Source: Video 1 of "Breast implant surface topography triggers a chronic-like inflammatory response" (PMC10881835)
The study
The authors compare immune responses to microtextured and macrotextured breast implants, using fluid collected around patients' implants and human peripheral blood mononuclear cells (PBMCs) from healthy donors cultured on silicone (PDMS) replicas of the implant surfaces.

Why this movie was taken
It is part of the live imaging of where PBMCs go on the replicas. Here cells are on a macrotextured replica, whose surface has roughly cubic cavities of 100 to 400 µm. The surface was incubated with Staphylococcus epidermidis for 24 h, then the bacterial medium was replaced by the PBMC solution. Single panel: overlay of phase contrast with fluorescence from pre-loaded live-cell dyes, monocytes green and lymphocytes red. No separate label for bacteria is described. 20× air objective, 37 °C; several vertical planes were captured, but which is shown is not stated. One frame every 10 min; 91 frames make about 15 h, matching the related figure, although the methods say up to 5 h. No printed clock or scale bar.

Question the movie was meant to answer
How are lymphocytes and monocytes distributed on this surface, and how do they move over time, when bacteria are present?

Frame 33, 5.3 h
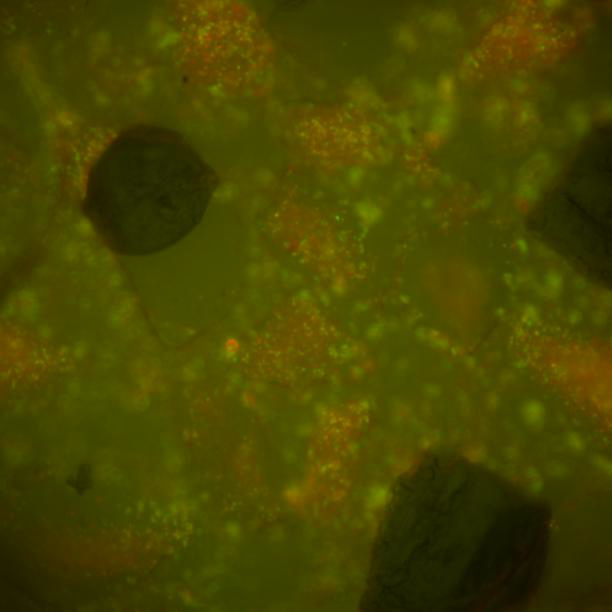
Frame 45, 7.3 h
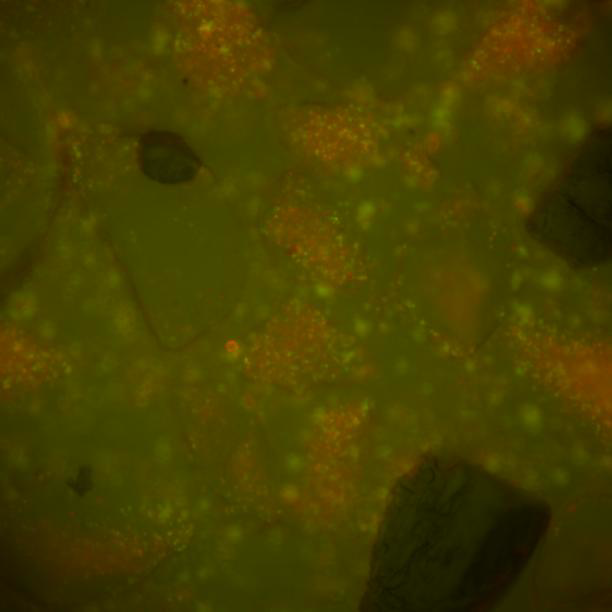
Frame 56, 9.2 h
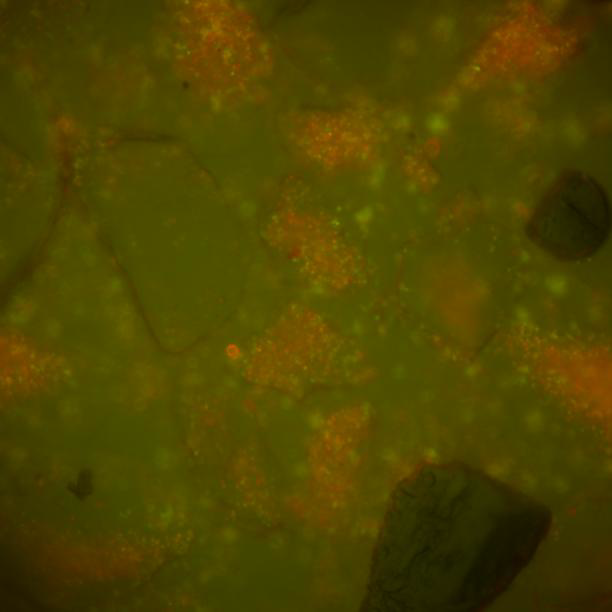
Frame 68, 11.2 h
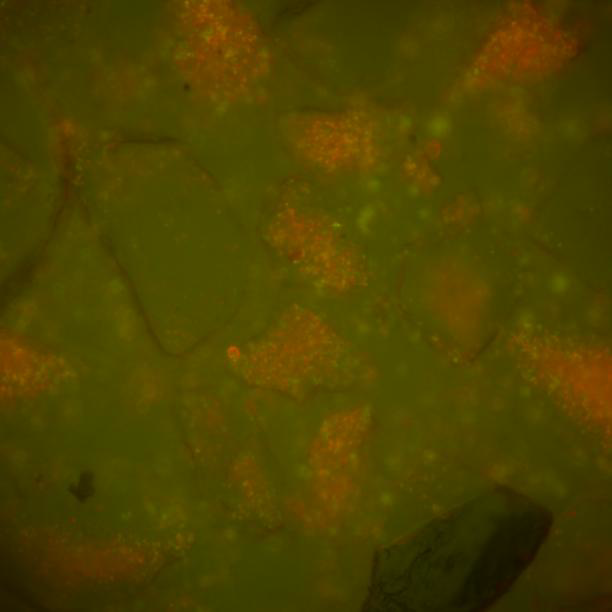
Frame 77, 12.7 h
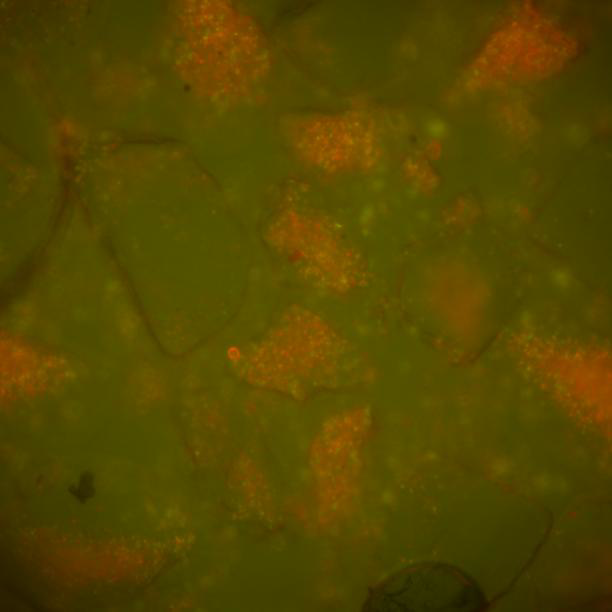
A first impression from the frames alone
Surface wetted late stays almost free of immune cells for hours beside dense patches. Seen: the elongated space opens from about 4.3 h and is fully wetted by 7.7 h, yet it holds only sparse faint points at 15 h, although a dense mixed patch lies just outside it. The later-cleared right-hand and lower-right spaces also fill little. Inference: trapped air during seeding may fix the cell map, with little active recruitment afterwards. This would confound any claim that macrotexture or bacteria choose where cells go. Air may equally have kept bacteria off these areas, making them internal bacteria-poor patches that attract no cells. A floor at another depth could hide some cells.

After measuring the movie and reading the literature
Cavities cleared late in one movie stayed sparse
In one field of rough silicone, all four cavities whose dark, probably air-filled region cleared at about five hours or later held few immune cells at the end, while two of the three cleared earlier held many, but the cause is untested.

The tests that would settle the cause (degassed replicas, z-stacks, labelled bacteria, a sterile movie) cannot be run: this is one field in the paper's only movie.

Fluid laid on a hydrophobic surface with deep cavities often leaves air in some of them. Here seven dark compartments shrink behind curved fronts and vanish between about 1 and 14 h, as dissolving air would. That they are air is inferred.

The observation holds. The elongated pocket clears by 7.5 h, yet at 15 h its red signal equals open surface (0.99), against about 1.4 in neighbouring patches. A few faint cells sit at its tip and upper corner. Counting all compartments, 4 of 4 cleared at 4.8 h or later end at background, and 2 of 3 cleared by 4.3 h end cell-rich. The first reader missed these early-filled pockets. The rank correlation with clearing time is -0.75, but with seven compartments p is 0.052, and 0.072 without the frame-cut corner.

Air excluding cells while most of them were landing is the best account, at about 60%. Why cells did not come later is less clear. Green flicker, a proxy for mobile cells, falls about two thirds by 7 h, suggesting exhausted supply, though bleaching may contribute. Against this, always-wet patches still gain red at 10-14 h. After wetting, only the early right pocket gains clearly. The lower-left floor is already red when uncovered and gains little; its cells seem to ride with the front. Cavity shape remains a serious rival, since two never-dark cavities fill only partly. Depth is not excluded, but wrinkles were resolved on two of the empty floors while dry.

The reader's 'map fixed at seeding' is not supported: the red pattern settles over 4-6 h and patches keep brightening. The bacteria-poor-floor idea is untestable; sterile Fig 4C,D also shows uneven filling.

The source prints this field in Fig 4E, empty pocket included, but describes accumulation in cavities and credits texture; I found no mention of air. The principle is known: large trapped bubbles exclude cells and cells gather at their edge (PMC12017620). There, newly wetted PDMS carries cells; here, late-cleared floors stay sparse. What remains new is a within-field contrast on an implant replica. As a caution, cavity-by-cavity counts should note which cavities held air. It does not overturn the finding that many wet cavities collect lymphocytes.

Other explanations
1. Cavity shape or depth decides both filling and air retention (about 30%, may coexist). For: two never-dark cavities below centre fill only partly; pale cavities in sterile Fig 4C,D, air history unknown. Against: the order by clearing time, but only n=7 and p=0.05-0.07.
2. Floor at another depth hides cells (about 15%). For: single plane; early right fills as a blurred glow. Against: wrinkled floor detail resolved while dry in the elongated and lower-right pockets (contrast 0.030 and 0.038 versus 0.016 early right); a dense blurred layer would still glow. No z-stack.
3. Front carries or banks cells. Lower left: red patch rides against the retreating edge and the floor is red as soon as uncovered (1.18), so that pocket need not have filled by settling after wetting. Elongated last corner: 1.05 to 1.19 by 6 h, then 1.12. Likely a real contributor there (about 50%).
4. Late floor does not hold cells (about 10%): not separable from supply.
5. Bacteria-poor floor attracts no cells (about 5%): bacteria unlabelled; untestable.
6. Compression or display artefact (under 5%): threshold changes leave the result unchanged; raw red agrees.

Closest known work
PMC12017620 (opened) is nearest. Same: hundred-micron trapped bubbles keep cells off titania; cells gather at the triple line; on PDMS a large bubble shrinks between 2 and 4 h, attributed possibly to gas dissolving. Different: MC3T3-E1 cells, 16 µm pillars, 2-4 h; there the newly wetted zone carries spreading cells that had rested above the bubble, while here late floors stay sparse. Left as new: the contrast between early- and late-cleared cavities within one field of an implant-texture replica with PBMCs, followed to 15 h.
PMC6420479 (opened, keyword passages): bacterial load on breast implant textures; no trapped-air result in those passages.
Abstract only: PMC12508712 (plastron repels A549 cells), PMC11780736 (plastron lifetime in biofluids), PMC3700771 (ultrasonic bath to remove trapped air in dermis seeding).
PMC10881835: source, opened.

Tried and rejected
- 'Early pockets fill after wetting, late ones do not' as a general rule: narrowed; clear post-wetting gain in only 1 of 2 cell-rich early pockets.
- Exhausted supply as a firm cause: downgraded, since always-wet patches still gain red at 10-14 h.
- Significance: rank test p=0.052 (n=7) and 0.072 (n=6); three interior pockets alone cannot test it.
- Puncta density as main readout: rejected; dry floor texture and compression give false spots (elongated 59 per 10,000 px while dry).
- Within-pocket gradients inconsistent: lower right falls with wetting time, elongated rises in the last corner, lower left flat.
- 'No recruitment after seeding': rejected.
- Direct literature match for air on breast implant textures: none in four searches.

